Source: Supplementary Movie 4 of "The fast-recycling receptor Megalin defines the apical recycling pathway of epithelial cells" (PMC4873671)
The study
The authors use live imaging and mathematical modelling to follow Megalin, a receptor of the epithelial cell surface, through the endosomes of MDCK (dog kidney epithelial) cells.

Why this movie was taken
It is a 3D version of a 2D live-imaging experiment. A subconfluent MDCK cell was transiently co-transfected with HA-tagged mini-Megalin (mMeg-HA; truncated outside the cell, full cytoplasmic tail) and Rab4-GFP, a marker of sorting endosomes. Surface mMeg-HA was labelled in the cold (4 °C) with a far-red anti-HA antibody (647-MαHA), then the cell was warmed to 37 °C and filmed by two-colour spinning-disc confocal microscopy. Colours are not stated in the caption; green is presumably Rab4-GFP and red the antibody-labelled Megalin, so yellow would be overlap. One panel: a tilted 3D rendering in a box with axes in µm (X and Y a little over 25, Z 10). No clock is visible; the frame interval of the 3D movies is not given (the matching 2D experiment lasted 45 min).

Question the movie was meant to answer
How does the distribution of surface-labelled Megalin change after warming, and does its overlap with Rab4 endosomes change, and when?

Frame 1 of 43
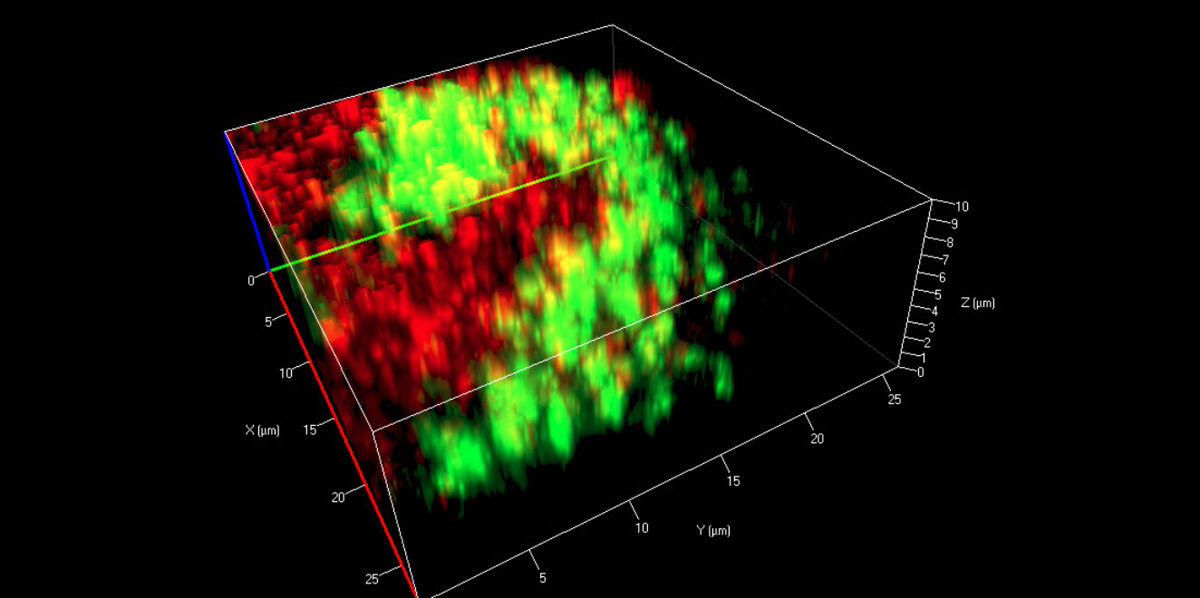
The cell is a subconfluent MDCK epithelial cell carrying a pulse of antibody-tagged mini-Megalin that it is about to internalise. Megalin is a scavenging receptor: from work in kidney proximal tubule, its cytoplasmic tail binds the clathrin adaptors Dab2 and ARH, and after early endosomes the receptor can recycle to the surface [PMC4194038]. Rab4 is a small GTPase that marks sorting endosomes, where cargo can be routed back to the surface. Cold labelling blocks endocytosis, so the antibody should tag only surface receptors, and warming starts them moving together. The experiment asks when that cohort meets Rab4 membranes.

At this point the two pools are still largely separate. Megalin forms a broad, punctate sheet with little Rab4 in it, as expected for receptor at the plasma membrane, perhaps in clathrin-coated pits or clustered by the bivalent antibody. Rab4 compartments crowd into thick masses flanking this sheet and thin to scattered structures farther out. The Rab4-poor zone between them is almost certainly the nucleus: the paper's single-plane recording of this cell shows an oval void there that excludes both labels, so the Megalin over it must lie above or below that plane. Some overlap already appears within and along the Rab4 masses in this tilted view. Most of it is probably surface Megalin lying over endosomes, because the single plane shows almost no Megalin inside the large mass at this moment, although a little early uptake is possible.

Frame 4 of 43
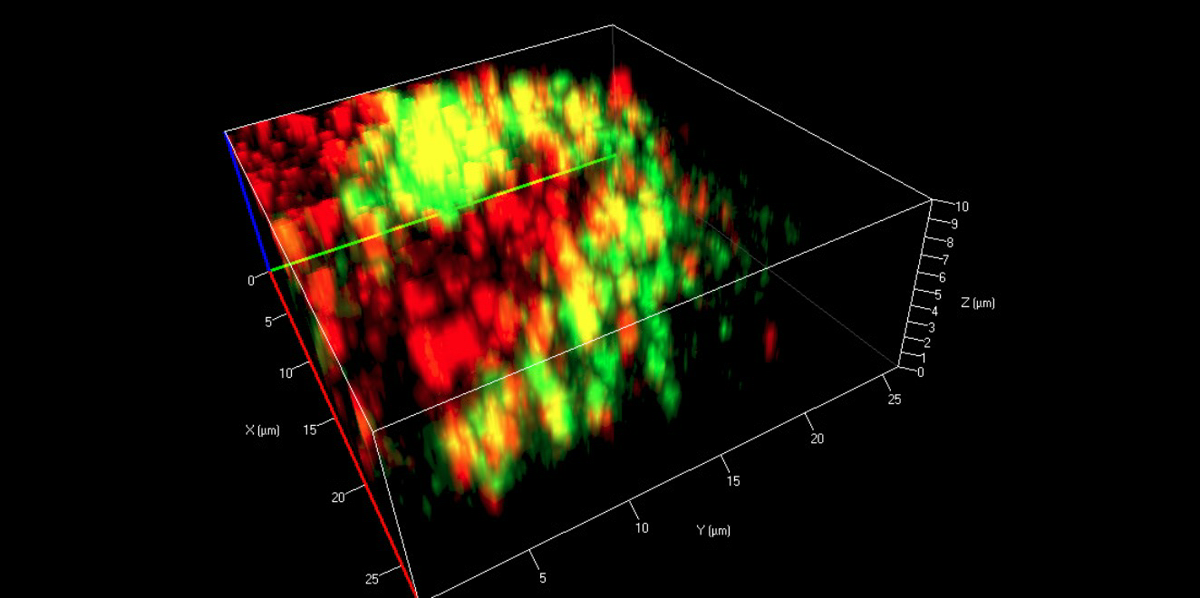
The labelled Megalin cohort is now probably entering the cell and reaching Rab4 sorting endosomes, within about 3 minutes of filming if timed from the paper's clocked single-plane recording of this cell. The fine Megalin sheet breaks up into fewer, larger, brighter clusters separated by dark gaps, and overlap spreads through the Rab4 masses. It is already clear in the large mass one frame (about 1 minute) after the start, then extends to the opposite flank and to endosomes near the cell edge that had carried almost no Megalin. The share of the Rab4 area in this view that also carries Megalin rises from about half to about 70%. The antibody pulse is finite, so brighter clusters suggest receptor being concentrated, probably as clathrin-coated vesicles deliver it and early endosomes fuse. Overlap also rises steeply in the single plane, where labels stacked at different depths are largely excluded, so real delivery is more likely than chance overlay, though the tilted view still inflates the amount.

Not all Megalin has arrived: a large cluster in the Rab4-poor zone grows while staying mostly free of Rab4. It could be an earlier endosome, for example one carrying Rab5, or receptor still clustered at the surface. Rab4-only signal shrinks mainly because Megalin now coincides with it, but total Rab4-GFP signal also falls somewhat, probably through bleaching.

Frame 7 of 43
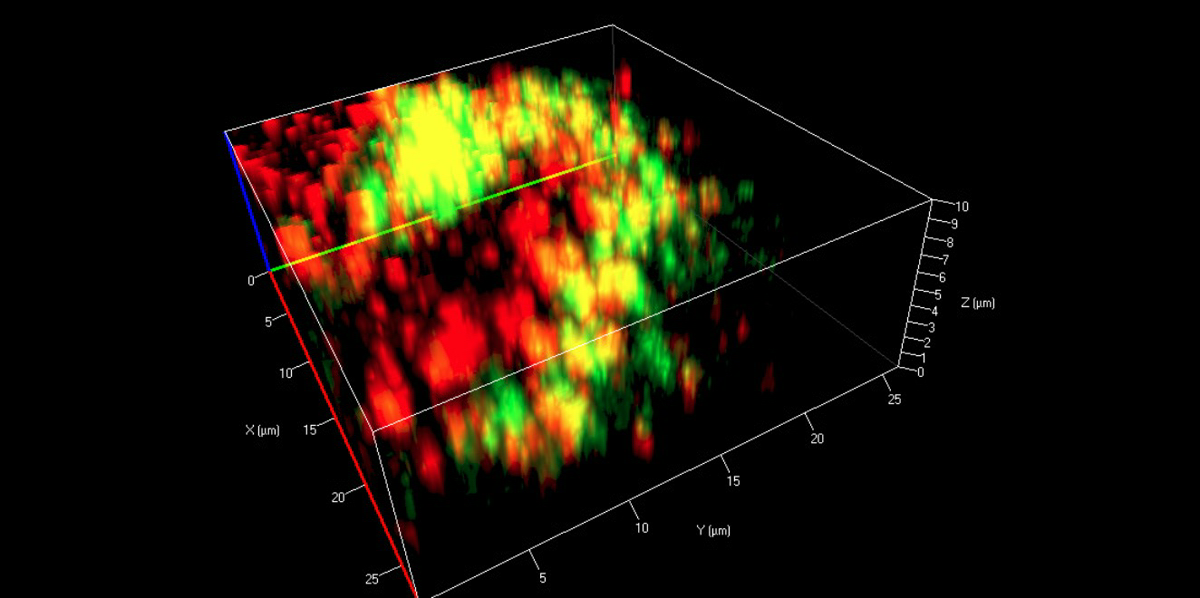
Megalin probably continues to leave the surface and gather in Rab4 sorting endosomes, now more gradually. The faint Megalin haze over the Rab4-poor zone clears to near black between discrete clusters, and the punctate sheet beside the large Rab4 mass becomes sparser. Both changes fit a finite surface pool being drained into endosomes, though lateral clustering at the surface or bleaching could contribute. The core of the large mass shows more continuous overlap. On the opposite flank, a broad, Megalin-rich patch with Rab4 appears first, then resolves into several clumps, suggesting that sorting endosomes move, fuse or divide while they carry cargo.

Delivery remains uneven. Some Rab4 structures near the cell edge still hold little Megalin, so they may be receiving less cargo or have already exported it. The large Megalin cluster in the Rab4-poor zone persists without clear further growth. It shows only slight Rab4 overlap along one side, which could be the start of Rab4 acquisition or a neighbouring endosome blurred into it.

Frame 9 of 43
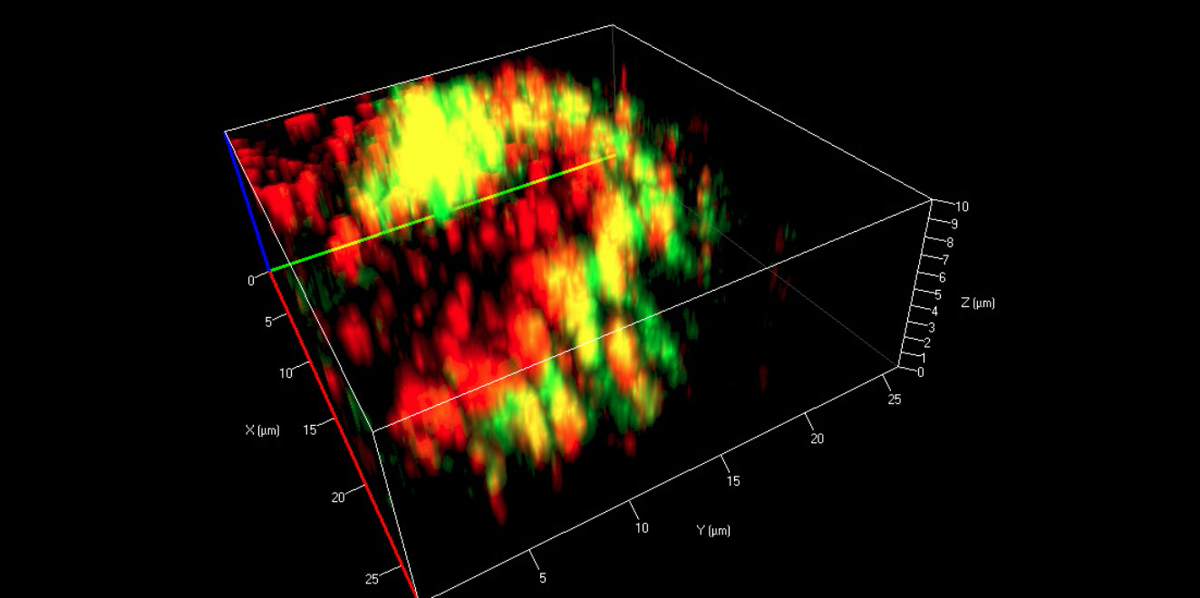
The cell's Megalin outside the Rab4 compartment is highly mobile, and much of it now lies against the Rab4-bearing flank. The large cluster in the Rab4-poor zone first shrinks and shifts toward that flank, then gives way to a broad Megalin band beside it, while smaller, separate Megalin puncta remain in the zone. That cluster was therefore probably a group of carriers rather than one lasting endosome. Early endosomes moving along microtubules and tethering to one another could produce this, but surface clusters drifting as the cell changes shape could too.

The band stays mostly free of Rab4, so being close to Rab4 endosomes has not yet meant shared membrane. Overlap does become more continuous in the large Rab4 mass and in several flank clumps, while the Megalin sheet beside the mass thins further. Both fit continued delivery from a draining surface pool. Rab4 structures nearest the cell edge still carry little Megalin, so loading remains uneven.

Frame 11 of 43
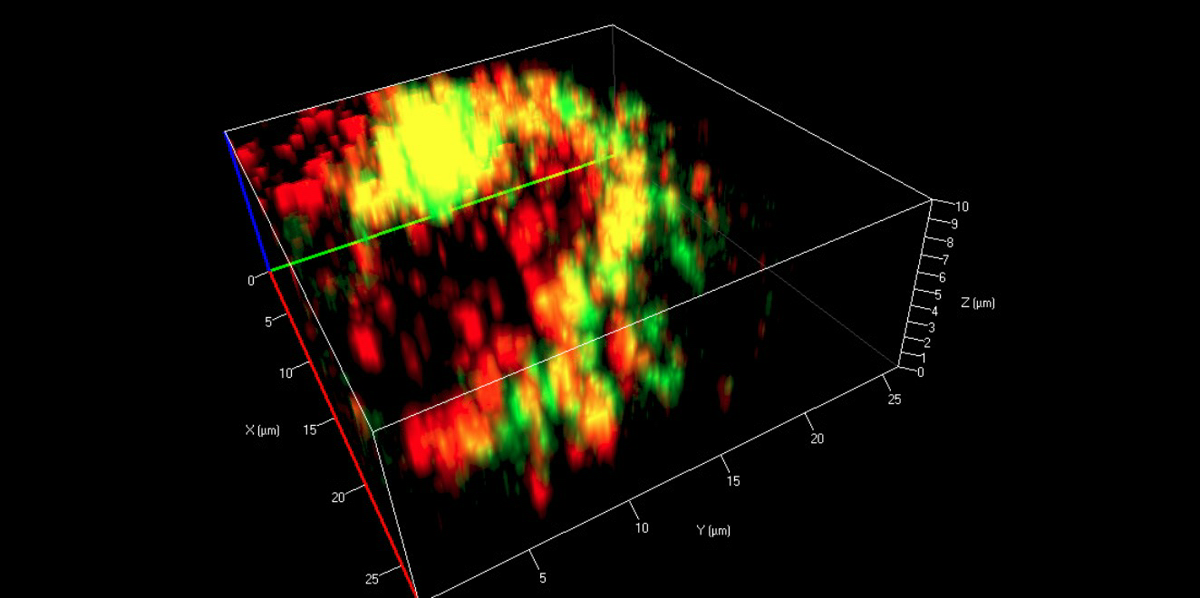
The Megalin pool is probably still moving into Rab4 endosomes around a Rab4-poor zone that now looks more like the nucleus. The broad Megalin band beside the flank breaks into separate clusters, then the zone darkens and gains a sharp border, with Megalin and Rab4 lined up along it. A nucleus excluding endosomes would produce such an edge, and the few Megalin puncta left inside it probably lie above or below.

At the far end of the former band, Megalin that had been nearly free of Rab4 now overlaps it in part. This hints that closeness is turning into shared membrane, by fusion or Rab4 recruitment, though endosomes stacked along the optical axis could mimic it. Two Rab4-free puncta over the zone barely move, so not all Megalin carriers are as mobile as I suggested; these may be surface clusters or tethered early endosomes.

The large Rab4 mass stays heavily loaded, while Rab4 structures near the outer edge remain Megalin-poor.

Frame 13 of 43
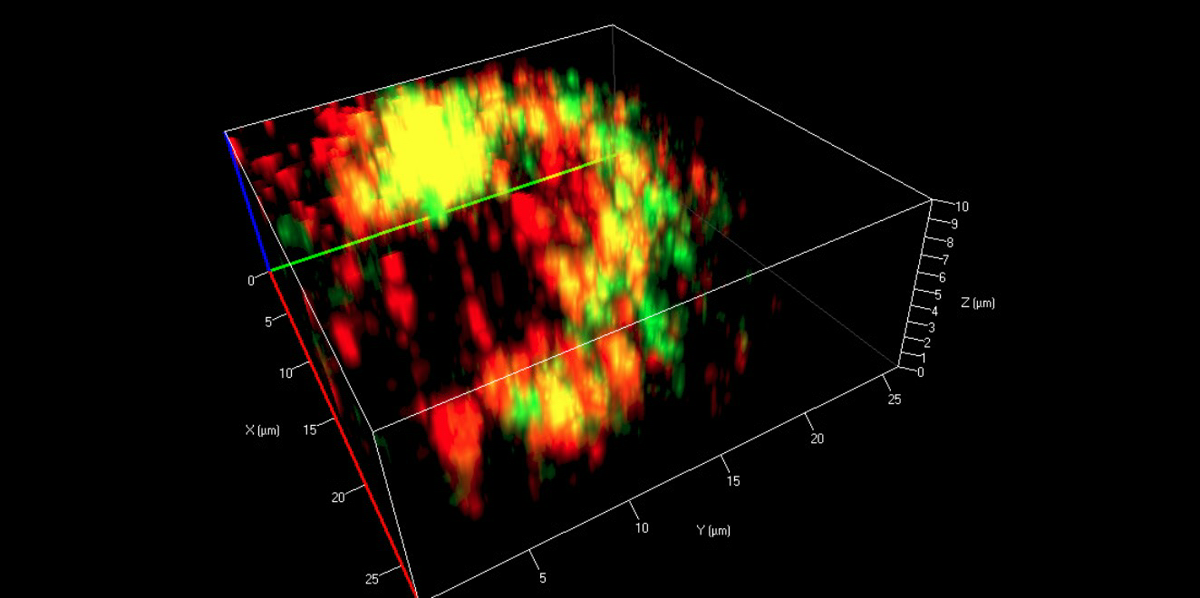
The sorting endosomes along the flank are probably regrouping while Megalin spreads further among them. The lower flank starts as Megalin-rich and Rab4-rich clumps side by side, merges into a more continuous, heavily overlapping band, then gathers into a compact group. In this group mixed membrane surrounds a small Rab4-rich core, and a Megalin-rich clump with little Rab4 now sits apart from it. Such quick joining and parting fits endosomes tethering, fusing and splitting on microtubules, but they may only be crowding together, since single endosomes are not resolved here.

The flank now looks layered, with mostly Megalin facing the Rab4-poor zone, overlap in the middle and Rab4-rich membrane outside. The outer Rab4 endosomes may be unloaded or may already have returned their receptor; a small offset between channels could exaggerate the layering. The zone stays free of Rab4. Its edge is less sharp in this tilted view, probably because Megalin puncta above or below cross it; in the single-plane recording of this cell the same void stays sharply bounded and empty, which supports the nucleus. The large Rab4 mass stays loaded.

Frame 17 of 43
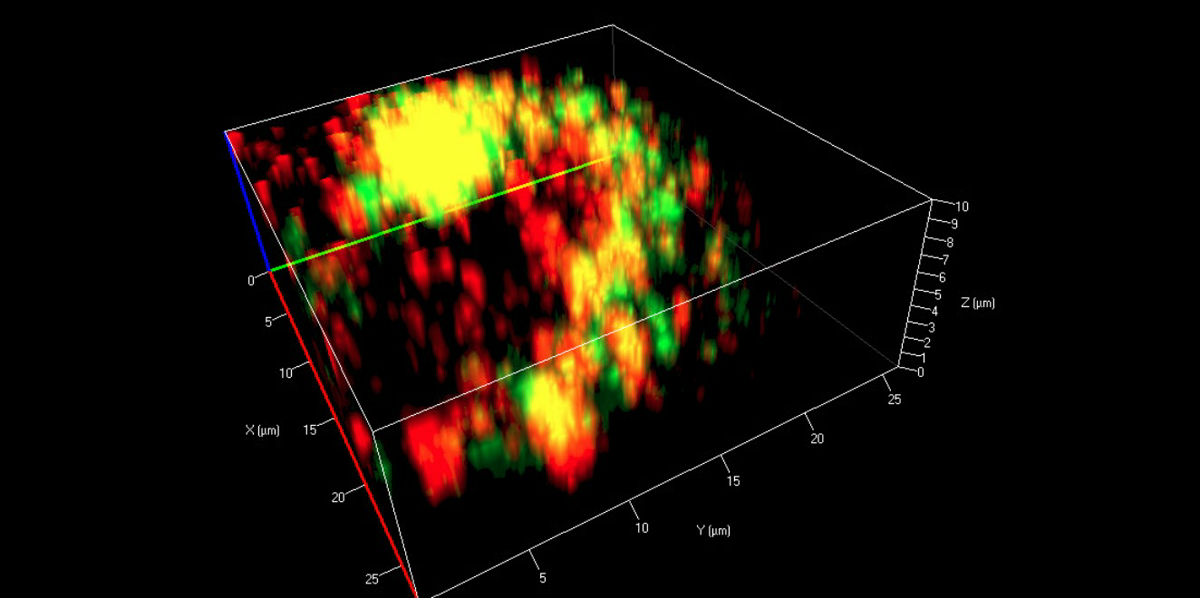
The large Rab4 mass probably keeps accumulating Megalin: its overlapping core becomes rounder and more continuous while the Megalin patches beside it thin to scattered puncta. Endosomes clustering at the microtubule-organising centre could produce such a mass, but the signal looks saturated, so further loading cannot be measured.

The lower sorting endosomes consolidate too. The Rab4-rich core I described shifts to the edge of its group, then shrinks to a rim as the group tightens into a strongly overlapping body with Megalin on its far side. Separate membrane domains or tethered endosomes would fit. Megalin and Rab4 are ordered oppositely here and along the flank, so a uniform channel offset cannot explain both.

The neighbouring Megalin-rich clump gains some overlap and then largely loses it, suggesting passing contact rather than lasting fusion. Megalin puncta over the probable nucleus keep rearranging without clearly gaining Rab4, so my stationary pair was not a lasting feature. Part of the cohort therefore still lies outside Rab4 endosomes.

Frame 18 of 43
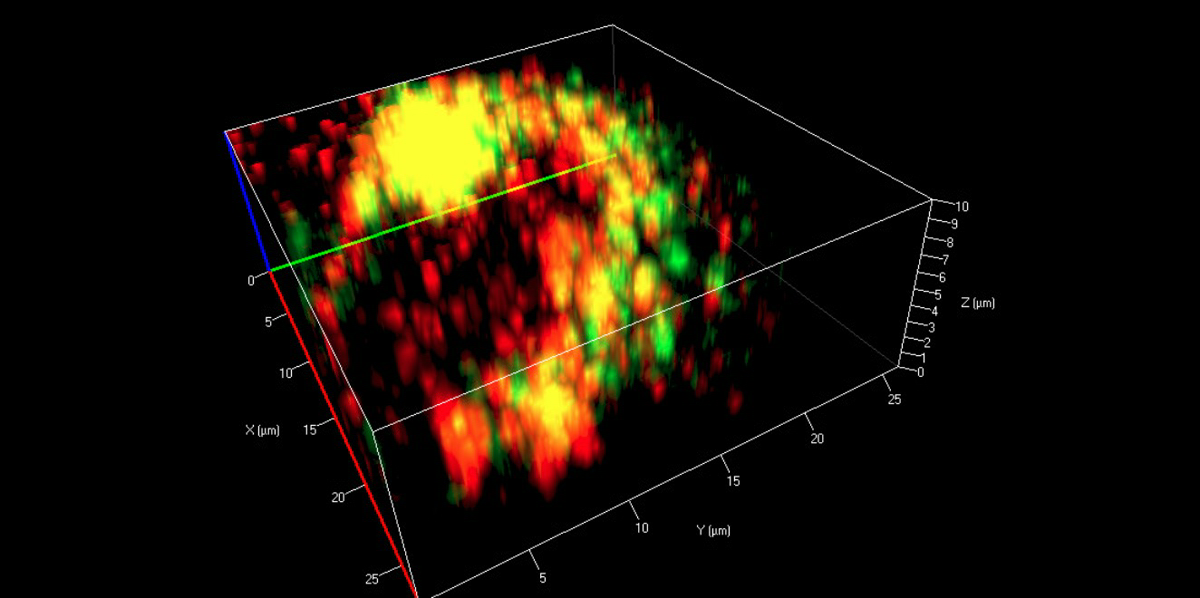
Megalin and Rab4 membranes are probably mixing in places where they had stayed apart. On the flank, the Megalin-rich layer facing the probable nucleus gains Rab4 overlap, which weakens the layering I described. A Rab4-rich patch beside the large mass now also carries Megalin. Fusion of incoming carriers with sorting endosomes, or Rab4 recruitment onto Megalin endosomes, could do this, though so could endosomes moving over one another along the optical axis.

The lower group loosens as its Rab4 rim recedes and Megalin-rich membrane spreads around its overlapping core. The neighbouring Megalin-rich clump lies closer and regains overlap, while mixed membrane partly fills the gap that held mostly Rab4. Its contact with Rab4 endosomes therefore looks repeated rather than a single passing event, as tethering or transient fusion would allow, but one frame cannot show whether it lasts.

The large mass stays saturated, and Megalin puncta over the probable nucleus rearrange while remaining free of Rab4, so mixing is still incomplete.

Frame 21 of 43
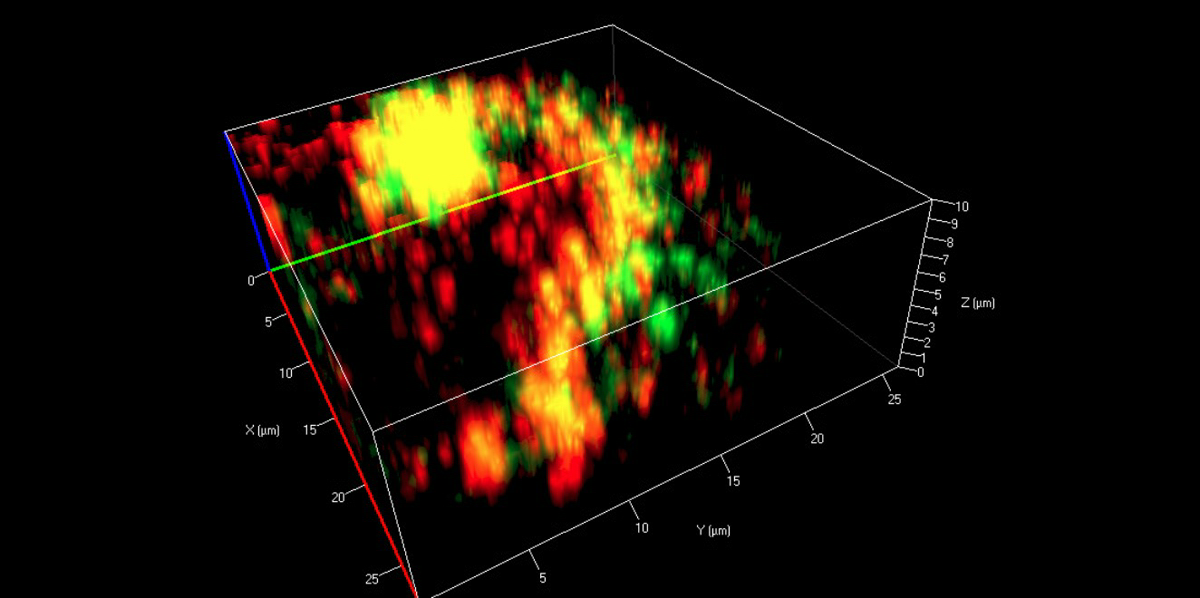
The flank's sorting endosomes are probably drawing the Megalin beside them into shared or closely apposed Rab4 membrane, then redistributing it. The Megalin-rich layer facing the probable nucleus first loses some overlap, then mixed membrane condenses into a compact body, which breaks into elongated pieces that link the flank to the lower group in one column. Tethering and fusion followed by fission or tubulation along microtubules would fit, though endosomes crowding and dispersing would look the same.

The zone over the probable nucleus now holds fewer, more isolated Megalin puncta, still without Rab4. They may have joined the flank, but I cannot trace individual puncta there, and recycling or bleaching could also thin them.

The neighbouring Megalin-rich clump stays separate but retains partial overlap, so Rab4 is probably associated with it for longer than the passing contact I first proposed. A Rab4-rich structure on the outer flank remains Megalin-poor, so loading is still selective or incomplete. The large mass stays saturated.

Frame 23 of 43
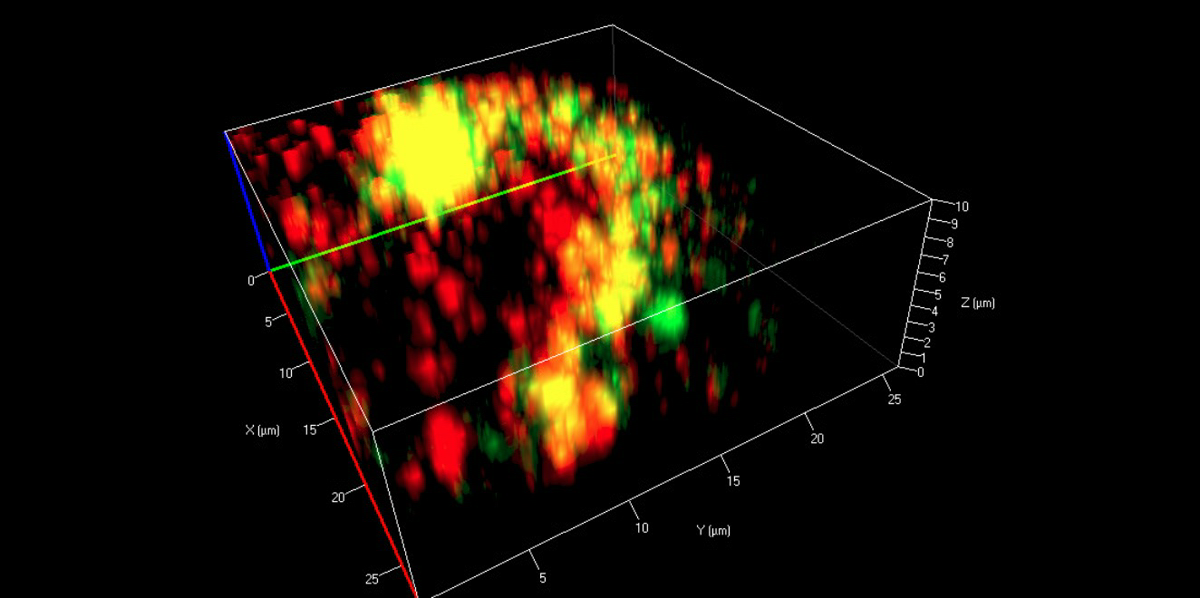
Some Megalin is probably parting from Rab4 membranes while other Megalin stays with them, as expected if sorting endosomes export cargo as well as receive it. The neighbouring Megalin-rich clump loses its overlap and moves away from the lower group, leaving faint Rab4-only membrane in the gap. This argues against the lasting Rab4 association I proposed in the last note. Fission of mixed endosomes, or Rab4 leaving the membrane, would fit, as would the end of tethering.

On the flank, the column separates into two strongly overlapping bodies with a narrow, Megalin-rich link. The outer Rab4-only arc shrinks to one compact structure that still carries little Megalin.

Megalin puncta over the probable nucleus and beside the large mass become larger and brighter without Rab4, so steady depletion or bleaching cannot explain their earlier thinning. They may be recycling carriers or regrouped early endosomes. The large mass looks somewhat narrower, perhaps from export or reshaping, but its core remains saturated.

